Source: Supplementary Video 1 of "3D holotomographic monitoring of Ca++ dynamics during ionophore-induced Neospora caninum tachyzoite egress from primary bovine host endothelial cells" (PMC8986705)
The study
The authors infect primary bovine umbilical vein endothelial cells (BUVEC) with tachyzoites of the intracellular parasite Neospora caninum (strain NC-1), treat them with the calcium ionophore A23187 (15 µM), and follow calcium and parasite behaviour in live cells at 24 or 42 h post-infection.

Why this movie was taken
It records infected cells treated at 24 h post-infection. Left: label-free holotomographic image based on refractive index (grey). Right: the same field, fluorescence of the calcium dye fluo-4 AM in a 'fire' pseudo-colour scale (dark blue low, through purple and red, to yellow-white high). Tachyzoites lie in groups, called meronts, inside host cells. 60× objective; one image every 6 s; printed clock 00:00 to 20:00 (min:s). The exact moment of ionophore addition relative to the clock is not stated, and no scale is given for the movie.

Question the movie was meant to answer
Does the calcium signal change over time under ionophore, and where, and what do the intracellular parasites do at this stage of infection?

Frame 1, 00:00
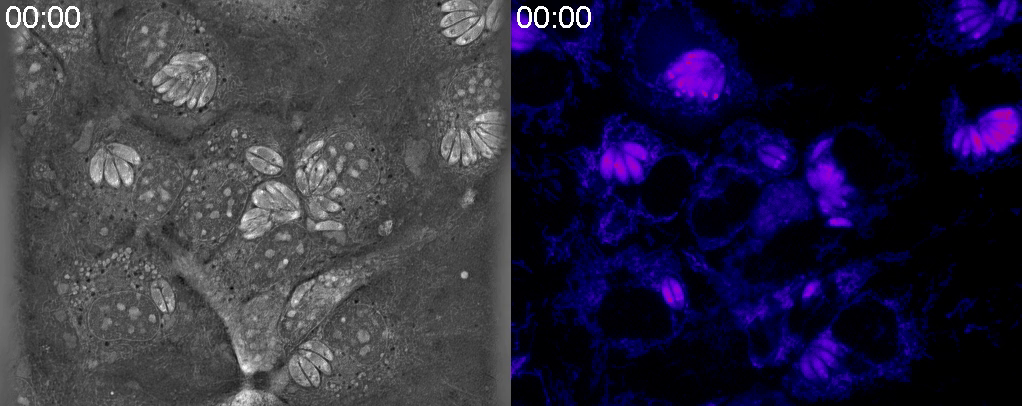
Neospora tachyzoites are growing inside bovine endothelial cells, each group enclosed in a parasitophorous vacuole made at invasion. They multiply by endodyogeny, two daughters forming within each mother. The groups here range from pairs to fans of several slender, tightly packed parasites beside host nuclei, so the vacuoles have reached different division stages, probably through unequal growth or invasion times.

In related apicomplexans, tachyzoites keep cytosolic calcium low by pumping it into the ER and acidic stores; a rise activates calcium-dependent kinases, microneme secretion, motility and egress. A23187 carries calcium across membranes, bypassing normal signalling, so it tests whether host and parasites show a calcium rise and whether parasites this early will leave.

At this point the meronts are intact and their parasites still grouped, with no sign of egress. Fluo-4 is strongest in most tachyzoites, though one central meront is much dimmer than its neighbour. Host nuclei are dark, and host signal follows a faint perinuclear network, probably dye trapped in mitochondria or ER. Because fluo-4 is a single-wavelength dye, brighter parasites may have loaded more dye rather than hold more free calcium; changes within each cell will say more. Ionophore may or may not already be present, so this is a starting reference, not a proven resting state.

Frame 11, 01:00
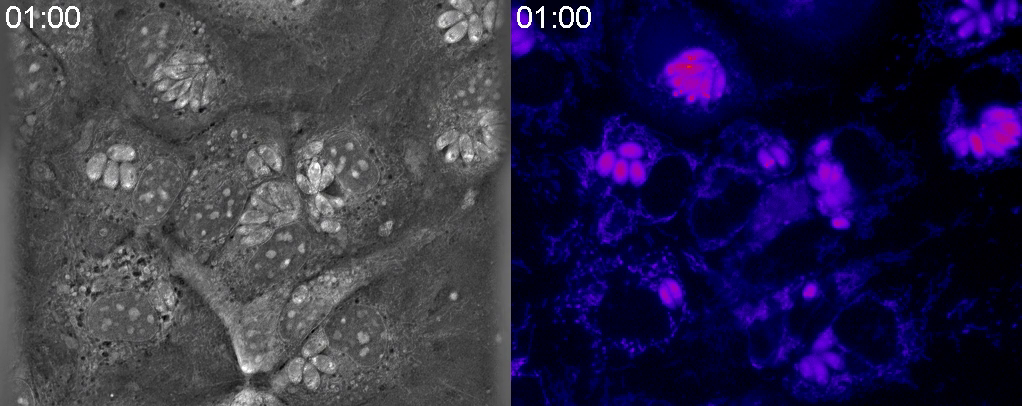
The tachyzoites are now responding, probably to ionophore already acting. Peak fluo-4 rises by roughly a third in the large upper meront and the small central pair, much of it within the first 30 seconds, and by about a tenth in the left meront. Because it rises within the same parasites, it fits calcium entering their cytosol better than unequal dye loading. In several meronts, slender parasites become shorter and plumper and separate from their neighbours, with the left group changing mostly between 00:18 and 00:42. This could be contraction or ion-driven swelling, though tilting may exaggerate it. The dim central meront stays the faintest and keeps a fan that broadens, but its summed signal rises by about a quarter, much as in the upper meront. Its dimness is therefore a low starting level, not an absent response.

The host cells are affected too. In the lower-left cell, between 00:48 and 01:00, low-refractive-index vacuoles crowd around the nucleus and the fluo-4-labelled network breaks into dots. This is probably organelle swelling and mitochondrial fragmentation, as calcium overload causes in other cells. Most host nuclei remain dark, and no parasite has visibly left its host cell, so loosening within meronts is not yet egress.

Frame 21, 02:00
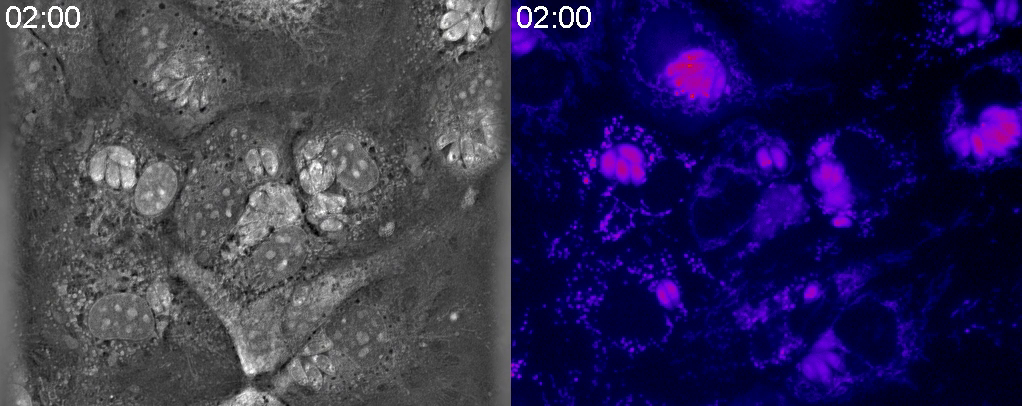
The host cells are now failing one after another, while the parasites' calcium signal has largely levelled off. The change seen first in the lower-left cell reaches the left infected cell by about 01:18 to 01:42 and then the central-right cell: the fluo-4-labelled network breaks into bright dots, and the nucleus stands out, sharply bounded and optically denser than the cytoplasm. This fits mitochondrial fragmentation with cytoplasmic swelling and dilution, or nuclear condensation, probably from ionophore-driven calcium overload. Neighbouring cells still keep a continuous network, so cells differ in tolerance or ionophore uptake.

The tachyzoites stay inside. In the left meront, the parasites that had separated are pressed together again, so that loosening was not a step toward egress. The dim central meront turns optically dense and loses its clear parasite outlines between 01:12 and 01:42 as small host vacuoles gather beside it, while its fluo-4 rises only about a tenth. Compression or parasite damage could explain this.

Most host nuclei remain nearly dark, but in the upper infected cell the nuclear region is already beginning to glow while its network is still continuous. A faint diffuse signal is also rising across the whole field. Some host cytosolic dye therefore probably reports calcium, although most seems trapped in organelles and dye in the medium could add to the haze.

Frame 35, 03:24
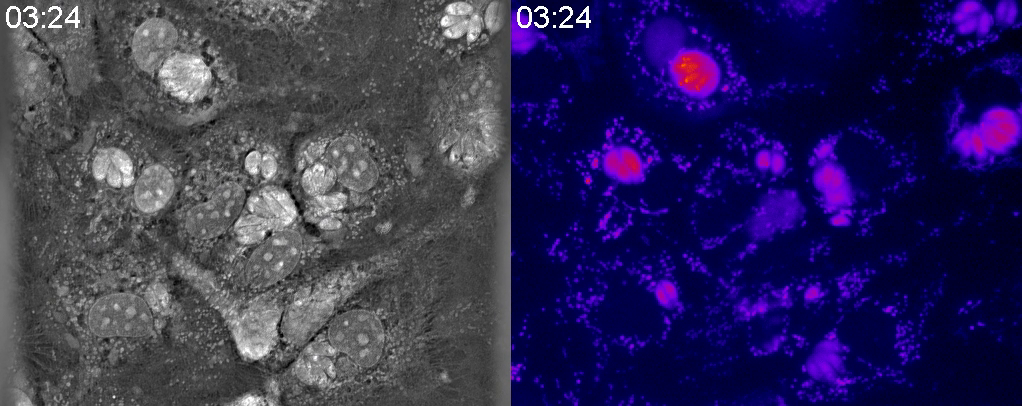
The host-cell failure now spreads to at least three more cells, each switching within tens of seconds. The upper cell changes between 02:12 and 02:30: vacuoles open around its meront, its mitochondria-like network breaks into dots and its nucleus becomes sharply bounded. The lower-right cell follows at about the same time, and the central cell between 02:54 and 03:24, its nucleus shrinking and wrinkling. Such abrupt, staggered collapse suggests each cell crosses its own threshold of calcium overload. Cells also begin to lose contact: from about 02:42 a gap opens between the two spindle-shaped cells in the centre, and the tip of one draws back from its neighbour, as expected if the cortex contracts or junctions and adhesions give way.

In the upper cell, the meront is squeezed from an open fan into a dense ball, probably as surrounding cytoplasm and cytoskeleton give way, and its fluo-4 becomes brighter. Its area falls by about 30% while its summed signal rises only about 5%, and the left meront behaves similarly by 03:24. Most of this brightening is therefore the same dye packed into a smaller, rounder body, with little sign of renewed calcium entry. The upper host nucleus glows more strongly, stepping up as its network breaks, which fits a calcium rise there or dye leaking from organelles.

Parasite outlines reappear in the dim central meront, so the earlier blurring was not parasite destruction. No tachyzoite leaves.

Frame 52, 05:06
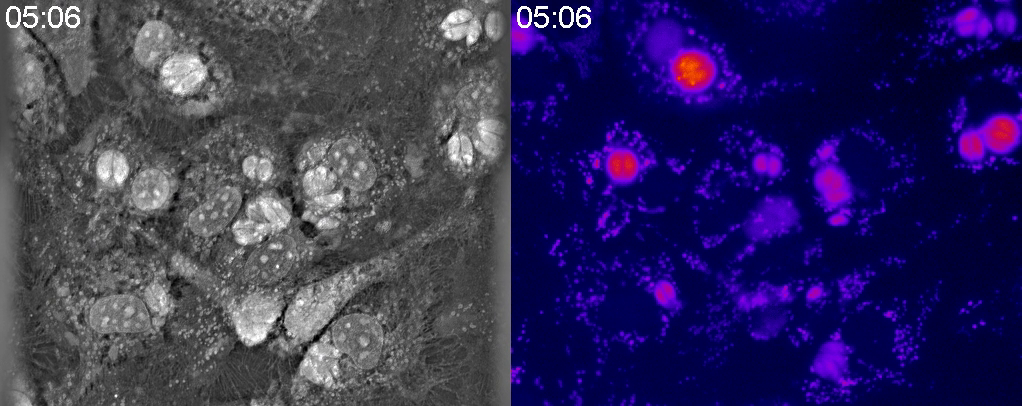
The meronts keep brightening mainly because they keep shrinking, while the wave of host collapse reaches its last visible cell. The upper meront's mean fluo-4 climbs by about a fifth as its area falls by about a sixth, leaving its summed signal nearly constant. The left meront does the same as its parasites round into two plump, tightly apposed bodies. The central pair hardly changes in size and hardly changes in brightness. Rounding also piles dye along the line of sight, so these rises need no further calcium entry, although a small contribution cannot be excluded. The dim central meront brightens slightly as it too contracts.

The right-edge cell is the latest host to fail. Vacuoles open beside its parasite fan at about 03:30, its remaining network breaks into dots and its nucleus becomes outlined by about 04:00, and the fan draws into two compact groups by about 04:24. Host injury here slightly precedes most of the meront's compaction, which fits parasites being squeezed as their surroundings give way; parasite contraction could still contribute.

In the centre, the retracting spindle-shaped cell leaves a widening gap crossed by fine radiating strands, probably retraction fibres still attached to the substrate, so cells are losing adhesion.

Several minutes of raised signal have still produced no visible egress.

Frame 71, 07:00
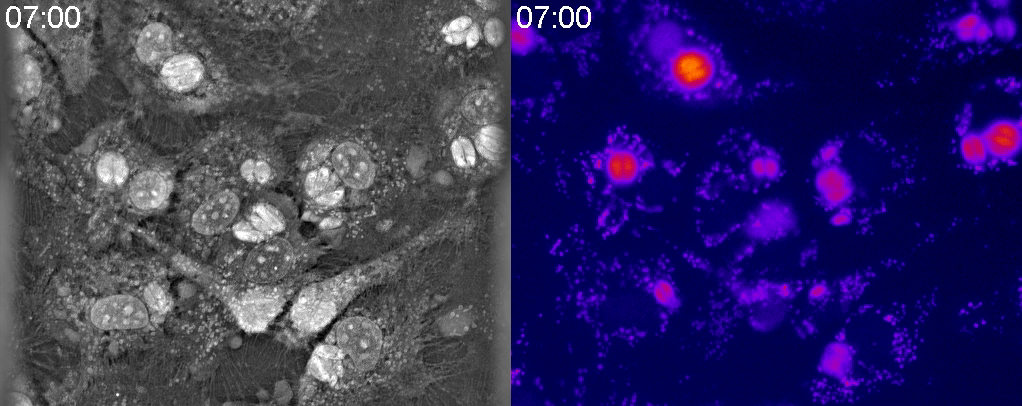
The dying host cells are now beginning to bleb, while the parasites' calcium signal has largely reached a plateau. Smooth, rounded, organelle-free bulges appear beside the lower-left meront by about 05:42 and along a neighbouring cell margin by about 06:24, then persist. They are probably plasma-membrane blebs: calcium overload can weaken the link between membrane and actin cortex, so internal pressure pushes cytosol outward. Their lack of obvious fluo-4 signal suggests that little free dye enters them.

Around the dim central meront, a homogeneous grey compartment emerges from about 05:42 and widens into a crescent by 07:00. Its tachyzoites draw together on the other side and show sharper, elongated outlines. The parasitophorous vacuole may be swelling with fluid, or a host bleb may be pressing against it; its membrane cannot be resolved. These parasites brighten by about a tenth as they draw together, much as the upper meront does, so packing accounts for the change without a calcium surge.

Most other groups hold nearly steady. All visible groups stay in place, so host damage alone has not released them.

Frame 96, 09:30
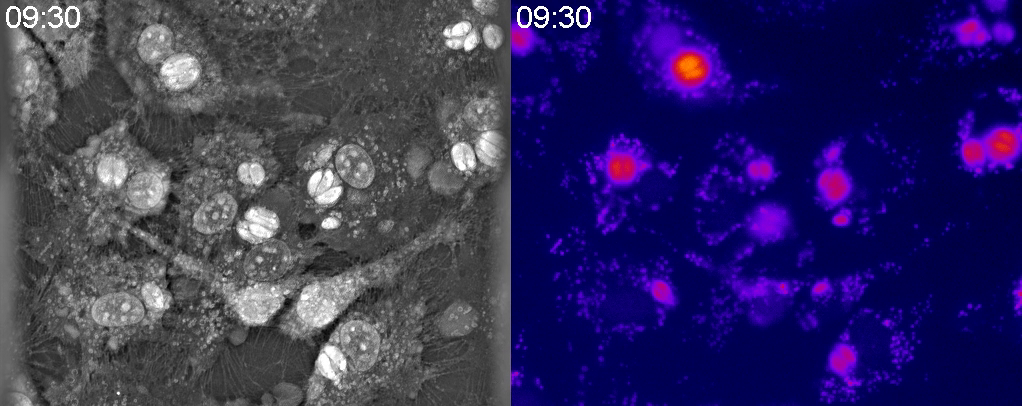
Host retraction, already under way between the central spindle-shaped cells, now reaches the left infected cell, while the tachyzoites pack tighter instead of leaving. That cell draws its cytoplasm in around its nucleus and meront between about 07:24 and 08:42, leaving a dense, spiky margin, and its fluo-4-labelled dots gather closer to the parasites. Actomyosin contraction with loss of adhesion would explain this, and raised calcium probably drives it. The rounded bulges beside the right-edge cell enlarge, so blebbing continues.

In the centre-right meront, plump, sharply outlined parasites close into a rosette by about 08:12. The dim central meront follows more slowly, its fan rounding into a compact group by 09:30 beside the persistent grey compartment. The lower-right meront loses about a quarter of its area and gains about a quarter in mean brightness, so dye concentration alone would suffice there. The central meront also brightens as it compacts, and its peak signal is now nearly twice that at the start. It remains dim only because it began dim, so it has followed its neighbours rather than resisted the treatment.

The upper meront holds its plateau. Sustained signal still brings no visible egress, perhaps because parasites at this stage are not ready to leave, or are themselves impaired.

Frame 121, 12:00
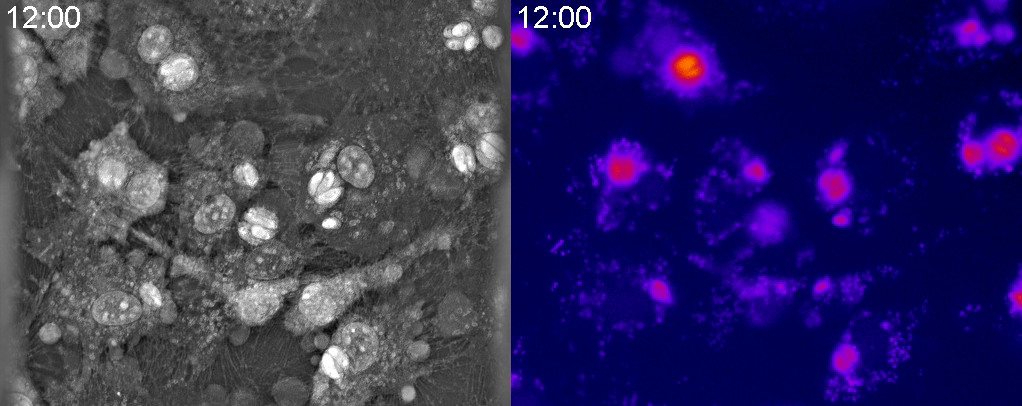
Blebbing is now spreading through the dying host cells, while the parasites stay inside and their fluo-4 starts to slip from its plateau. Rounded bulges multiply around the lower-right cell from about 10:18, and a large one swells beside the central pair. Others appear beside the lower-left meront and on the upper cell's margin by about 11:12, then enlarge, as expected if cytosol is pushed out wherever membrane detaches from a weakened cortex.

The upper cell's new bleb carries a faint fluo-4 glow by 12:00, while its nucleus dims. This amends the earlier view that blebs hold little dye: here, soluble dye probably flows from nucleus and cytosol into the bleb, so the nuclear dimming need not mean falling calcium. Organelle dots fade in some central cells, through dye leakage, bleaching or a calcium drop.

The upper, left, right-edge and dim central meronts each lose about 6 to 9% of their peak signal without spreading much, so their dye, or the calcium it reports, is beginning to fall. Only the shrinking central pair brightens. The left host cell contracts into a thicker mass that blurs its meront's outline. With no visible egress, host breakdown and parasite exit remain uncoupled.

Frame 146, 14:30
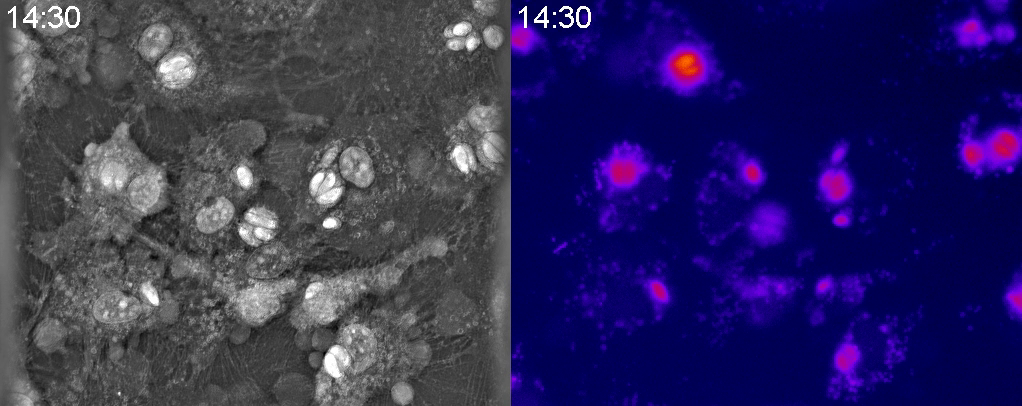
Host cells are now probably losing membrane integrity, while their tachyzoites stay inside and keep most of their fluo-4. In the upper cell, the nucleus continues to fade and, after about 12:48, its bleb fades too. Transfer into the bleb, proposed earlier, cannot explain both losses. Soluble dye leaking through a permeable host membrane fits better, though falling host calcium could contribute. The nucleus loses about half of its signal above the surroundings, whereas the adjacent meront loses only about 8%, so the parasites' signal is maintained separately, suggesting their own membranes remain largely intact.

Some parasites condense further. The small central pair draws into a narrower, denser body whose fluo-4 sharpens into an oval by about 13:12 to 14:06, and the lower-left meront becomes slender and optically bright. Both shrink by a fifth or more and brighten by roughly an eighth, as dye concentrated by contraction or water loss would without new calcium entry, although reorientation could also narrow their profile. The nucleus beside the central meront shrinks and becomes more uniform, as expected in advanced host injury.

The other meronts continue their slow decline, by about 5 to 10%. Even as hosts apparently become leaky, no tachyzoite visibly exits.

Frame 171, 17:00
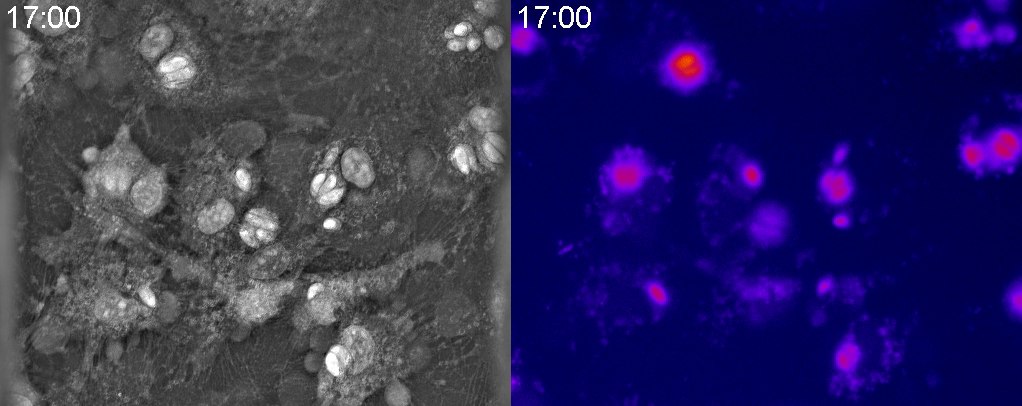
The infected cells have reached a slow late stage, with host organelles still losing fluo-4 and parasites losing it gradually in every meront. The left, upper, right-edge and dim central meronts each fall by about 8 to 10% over this interval, at similar rates despite very different starting levels. Such a shared decline fits bleaching or slow dye loss at least as well as a fall in parasite calcium, and the dye cannot separate these.

The left meront differs in form instead: it moves slightly toward its host nucleus and its tachyzoite outlines become harder to separate, while neighbouring meronts keep their definition. Its contracting host is probably thickening around it or lifting it, so the blur is local.

The fluo-4-labelled host dots fade further, especially around the lower-left nucleus, and the upper host's residual glow is almost gone, consistent with continued dye loss from damaged hosts. Existing blebs persist, and the small one on the left cell's margin rounds up slightly.

The parasites show neither a new calcium surge nor visible egress. Prolonged ionophore exposure may have left them impaired, as it makes extracellular Toxoplasma lose the ability to invade [PMC3510250], but these frames cannot establish viability.

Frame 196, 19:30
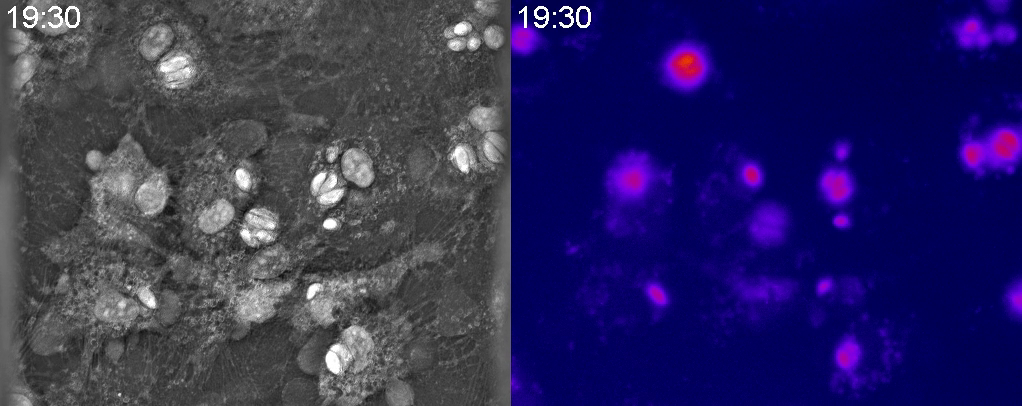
The left host cell is still slowly retracting, and it carries its meront with it rather than releasing it. Its pointed margin blunts between about 18:12 and 19:06, and the fluo-4-labelled parasites shift further toward the nucleus as their outlines dissolve and their glow broadens. Neighbouring meronts neither move nor blur, so this is a local effect: the contracting cell may be lifting or tilting its parasites out of focus, or covering them with thickened cytoplasm. Its signal falls by about a tenth, no more than the upper meront's, so the dimming needs no special loss of calcium in these parasites.

Next to the centre-right rosette, a small elongated parasite body becomes rounder and more distinct, probably by contracting or turning. Beside the lower-right cell, two neighbouring blebs abruptly join into one larger bulge between 19:12 and 19:18. Fusion of separate blebs, or the lifting of the membrane that still pinned them apart, would explain this; either way, damaged hosts are still passively deforming.

Elsewhere the right-edge and dim central meronts also fade slightly in place, with the upper one still brightest. No tachyzoite visibly leaves.

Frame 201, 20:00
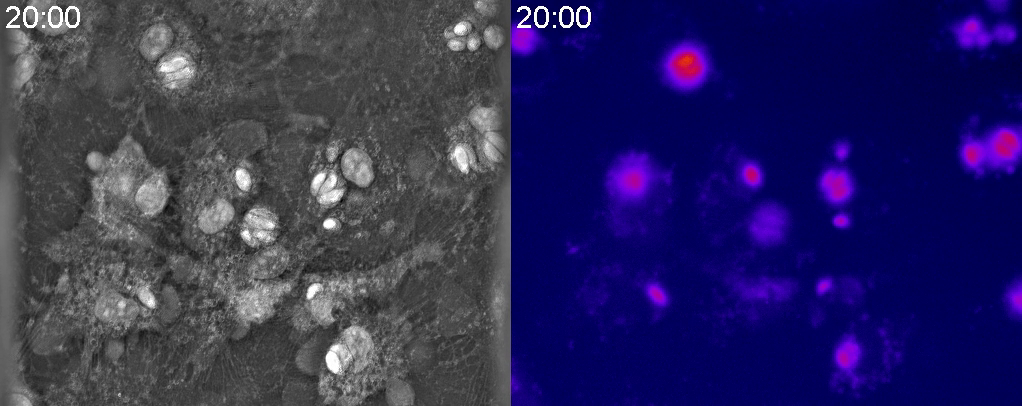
The infected cells do not visibly change over these last 30 seconds: the tachyzoites stay grouped inside their damaged hosts, and their fluo-4 levels hardly move. The upper meront remains strongest and the central one dim, while host blebs and nuclei keep their shapes.

This stillness suggests the fast phase is over, but half a minute is too short to show a steady state. The signal has been drifting down since about 10:00: the upper and right-edge meronts are now about 25 to 30% below their peaks, and the left one about 40% below, near its level at the start. Bleaching, dye leakage and falling calcium could all contribute; being single-wavelength, fluo-4 cannot separate these or give absolute levels. The parasites' compact shapes and remaining dye fit largely intact membranes, but cannot show that they are alive or able to move.

The recording therefore shows an early fluo-4 rise in meronts, further brightening as they compact, then a shared slow decline, alongside host collapse and without visible egress. Parasites at 24 h may not yet be competent to leave, or the treatment may be too damaging to allow exit; comparison with later infection and untreated cells would help distinguish these.

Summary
Neospora tachyzoites grow in vacuoles inside endothelial cells, and A23187 carries calcium across both partners' membranes. At 00:00 the meronts are intact groups and fluo-4 already labels most of them, unevenly. The signal rises within the same parasites by 01:00, most of it in the first minute. Host cells then fail one by one between about 00:48 and 04:00: their fluo-4-labelled network, probably mitochondria, breaks into dots and their nuclei become sharply bounded, consistent with calcium overload. Meronts meanwhile compact into dense balls or rosettes and brighten as they shrink. Cells in the centre pull apart from about 02:42, blebs appear from about 05:42, the left host retracts from about 07:24, and host organelle signal fades, clearly after about 12:00, probably as dye leaks. The upper meront is brightest between about 07:00 and 09:30. From about 10:00 most meronts slowly dim. No tachyzoite visibly exits by 20:00.

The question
The movie answers this partly. Fluo-4 changes over time, mainly in meronts, in three phases. Over roughly the first minute the summed signal rises by about 20 to 30% in the upper, right-edge, central-pair and dim meronts, and less in the left one; this is the best evidence for calcium entry. From about 02:00 to 09:30, peak brightness rises further in most meronts, but their area shrinks and the summed signal stays nearly constant or falls, so packing of dye explains most of this. The upper meront peaks at about 2.2 times its starting value and the dim central one at about 1.9 times, so they differ mainly in starting level. After about 10:00 the signal falls, to about 30% below peak in the upper meront and about 40% in the left one. Host signal mostly redistributes from network to dots and fades; the upper nucleus begins to glow before 02:00, peaks near 07:00 and is lost by about 17:00. A faint diffuse signal also rises across the whole field, from host cytosol or released dye. Parasites compact and stay grouped, with no visible egress at 24 h. In the authors' companion recording of larger meronts, presumably 42 h, parasites spread apart within minutes while the fluo-4 likewise rises early and later declines; meront maturity may therefore matter more than the size of the calcium signal. Unequal loading, leakage and bleaching also affect a single-wavelength dye. Without the addition time or an untreated control, the movie cannot prove that ionophore caused these changes.

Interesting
1. Host nuclei lose internal structure. Nucleoli stand out at 03:24 and 09:30, but several nuclei look nearly uniform by 20:00. This could mean nucleolar breakdown or nuclear protein redistribution during death. I am fairly confident of the change, not the cause. Test with nucleolar and DNA markers plus propidium iodide.

2. Meronts tighten as hosts fail. In the upper and right-edge cells, host vacuoles open at or slightly before the start of the main compaction. Parasites may be squeezed, contract or lose water. Compaction is clear; its cause is uncertain. Test with three-dimensional volume measurements, and with inhibitors of host actomyosin or parasite motility.

3. The central meront stays the dimmest, yet its signal rises in nearly the same proportion as its brightest neighbour's. It may simply have loaded less dye, or hold less calcium throughout. The similar proportion is measured on the display scale, so it is approximate. Test with a genetically encoded ratiometric sensor in the parasite, viability staining and regrowth after ionophore washout.

